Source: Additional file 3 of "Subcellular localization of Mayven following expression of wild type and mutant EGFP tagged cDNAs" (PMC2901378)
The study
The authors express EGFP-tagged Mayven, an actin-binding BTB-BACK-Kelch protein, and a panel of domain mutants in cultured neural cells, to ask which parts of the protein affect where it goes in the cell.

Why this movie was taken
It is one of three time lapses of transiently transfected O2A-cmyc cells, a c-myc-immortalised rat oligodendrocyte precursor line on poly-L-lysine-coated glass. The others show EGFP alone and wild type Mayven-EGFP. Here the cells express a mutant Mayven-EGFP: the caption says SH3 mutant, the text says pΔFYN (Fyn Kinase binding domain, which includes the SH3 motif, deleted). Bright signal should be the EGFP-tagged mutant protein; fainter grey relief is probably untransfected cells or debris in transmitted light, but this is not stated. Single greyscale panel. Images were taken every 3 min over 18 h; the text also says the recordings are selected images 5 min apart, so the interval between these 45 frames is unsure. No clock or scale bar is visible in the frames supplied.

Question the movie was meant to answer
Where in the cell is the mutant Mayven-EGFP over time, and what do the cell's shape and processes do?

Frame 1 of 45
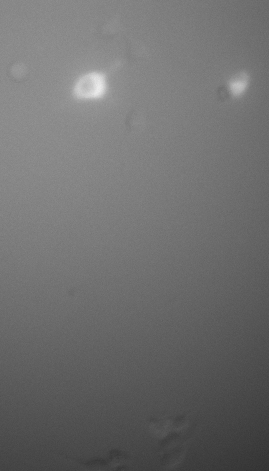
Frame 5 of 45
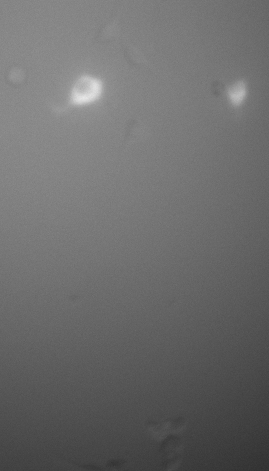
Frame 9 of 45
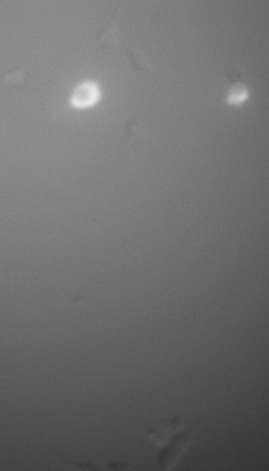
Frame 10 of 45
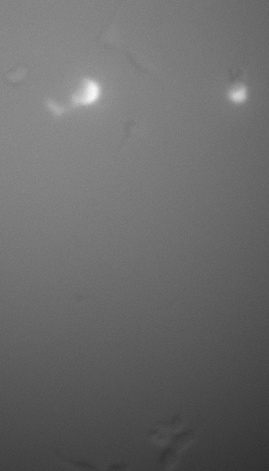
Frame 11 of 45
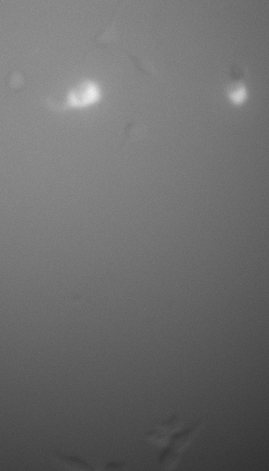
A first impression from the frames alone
The bright pool and dim nucleus seem to circulate mostly in one direction around the cell. Seen: ordering the brightest side by clock position suggests a drift with one handedness as displayed. It lies right in frames 1-3, toward the bottom by 5-6 and 14-16, lower left in 17, left in 18-20, top in 23-25, right in 27-29, bottom in 32-33, and lower left in 35 and 39. The dim oval sits roughly opposite. The notes treat these as separate rearrangements. Frames 10-11 break the sequence, several frames are nearly closed rings, and frame 41 (top) and later frames do not continue it. Established: nuclei in other cultured cells can rotate or shift under microtubule motors and actomyosin. Inference: a slow nuclear orbit or whole-cell turning could proceed while process sites stay fixed, decoupling internal polarity from the protrusion axis.

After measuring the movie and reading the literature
Nucleus circles inside a cell whose processes stay put
In one glial precursor cell (1 of 4 cells that could be measured), the dark, probably nuclear disc and the bright cytoplasm opposite it travelled about one and two-thirds turns clockwise as displayed over 41 frames and then went half a turn back, while the body axis and the two process sites stayed put.

What cannot be settled comes first. There is no nuclear label, no depth information, no certain frame interval and no inhibitor, so the disc's identity, its mechanism and any link to the mutant are untested. The case rests on 1 of 4 measurable cells.

Within that cell the first reader was right about the motion. A darker disc fitted in the soma in all 45 frames moves clockwise as displayed by 513 degrees to frame 39 and 600 degrees to frame 41. The brightness asymmetry, measured separately, gives 501 and 605 degrees, and taking every second or third frame gives 498 to 600 for the disc. Disc and bright pool stay opposite each other, SD 14 degrees. As the paper describes such mutants as cytoplasmic and absent from the nucleus, the likely picture is an off-centre nucleus with cytoplasm heaped opposite it. The body axis stays near 25 degrees and processes recur at the same two sites, so the whole cell is not turning in the plane, though rolling in depth remains possible.

Is it truly one-way? Not proven. The steps are smooth (20 degrees against 82 in shuffled order), and simple coin-flip walks seldom match frames 1-39 (p=0.005 to 0.05). But a nucleus wandering on a tether matches the net turn in 6 to 13 percent of runs, even though its swept area is rarer (p=0.0005). The first 20 frames alone show no significant direction, and one 96 degree step, if read the other way, would leave only 240 degrees. Frames 41-45 run back by 178 degrees, and with all frames p is 0.08 to 0.15. The disc's fitted size also varies and sometimes hits its limit.

Controls argue against artefact. The second expressing cell does not circulate and drifts the other way; a late round cell shows -166 degrees without a full turn. The wild type nucleus stays on one side. The EGFP movie is not testable. The wild type cell is far more spread, so no Mayven effect follows.

The paper's text and Figs 2, 3, 6, 7 and 8 do not report or plot this. The nearest paper opened shows clockwise nuclear and cytoplasmic circulation in isolated Caco-2 cells; C6 glioma nuclei shuttle in a line. What is left as new is a single glial precursor cell doing this with a fixed process axis: a modest new case of a known kind.

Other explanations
1. Undirected but persistent wander of an off-centre nucleus, giving net turns by chance. For: winding p=0.06-0.13, no significant direction in frames 1-20, reversal in 41-45. Against: swept area p=0.0005. About 0.5 as an account of the direction (it accepts that the nucleus moves).
2. Soma contents rocking or rolling in depth between anchored processes. For: rounded body, disc apparent size and depth vary. Against: nothing decisive; the fixed in-plane axis excludes only whole-cell turning in the plane. About 0.25.
3. Protein redistribution or a cortical wave without nuclear motion. Against: a disc outline can be followed opposite the bright pool. About 0.07.
4. Imaging artefact. Against: second cell in the same field does not circulate, body axis is fixed. The field does drift by several pixels, but angles are measured relative to the body. Under 0.03.
5. Aliasing changing the turn count. For: selected frames and the 96 deg step; wrong reading would leave -240. Against: thinned series agree. About 0.15.
6. Mutant-specific effect: 1 of 2 long-tracked mutant-movie cells and 0 of 1 wild type cell; cells differ in spreading. Cannot be claimed, about 0.1.

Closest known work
Nearest, PMC12387757 (opened): nuclei and cytoplasm of isolated Caco-2 cells turn clockwise seen from above at about 50 deg/h, actomyosin dependent, slower on poly-L-lysine; it cites either-direction rotation in MDCK and rotation in melanophores. Same: sustained mostly one-way intracellular circulation in a single cell. Differs: many labelled, circularly spread epithelial cells, tracked by nuclear texture; here an off-centre disc displaced around a two-process glial cell, with reversal, -16 deg/frame (about 190 deg/h only if frames are 5 min apart).
PMC3972233 (opened): C6 rat glioma nuclei shuttle back and forth along a bipolar cell, dynein needed. Same: nuclear motion in a bipolar glial cell. Differs: linear oscillation.
PMC13538037 (opened): somatic actin waves and oscillating neurites in neurons; no nuclear orbit in the passages read.
PMC2819424 (Levy and Holzbaur 2008, dynein in nuclear rotation of motile fibroblasts): not available, known from the reference list in a check.
PMC3648797 (opening only): OPCs swell before soma movement.
Left as new: only the cell type and the fixed bipolar process axis during circulation, in one cell.

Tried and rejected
Darkest-point detection was noisy at a tighter mask, replaced by a body-plus-disc fit. First S2 nucleus detector mislocated the nucleus, replaced by one checked on overlay. Background phase correlation was erratic and not used as rotation evidence. Process strength against nuclear angle: no relation. Shuffled-order test on net winding is uninformative (p=0.35-0.5), because random orders wind widely; used only for step size. Dark debris beside the second cell passes from left over the top to right in frames 1-15, also clockwise; unidentified, not interpreted. Searches on nuclear rotation in glia or with Kelch proteins gave no match, but the search engine returned many unrelated papers.

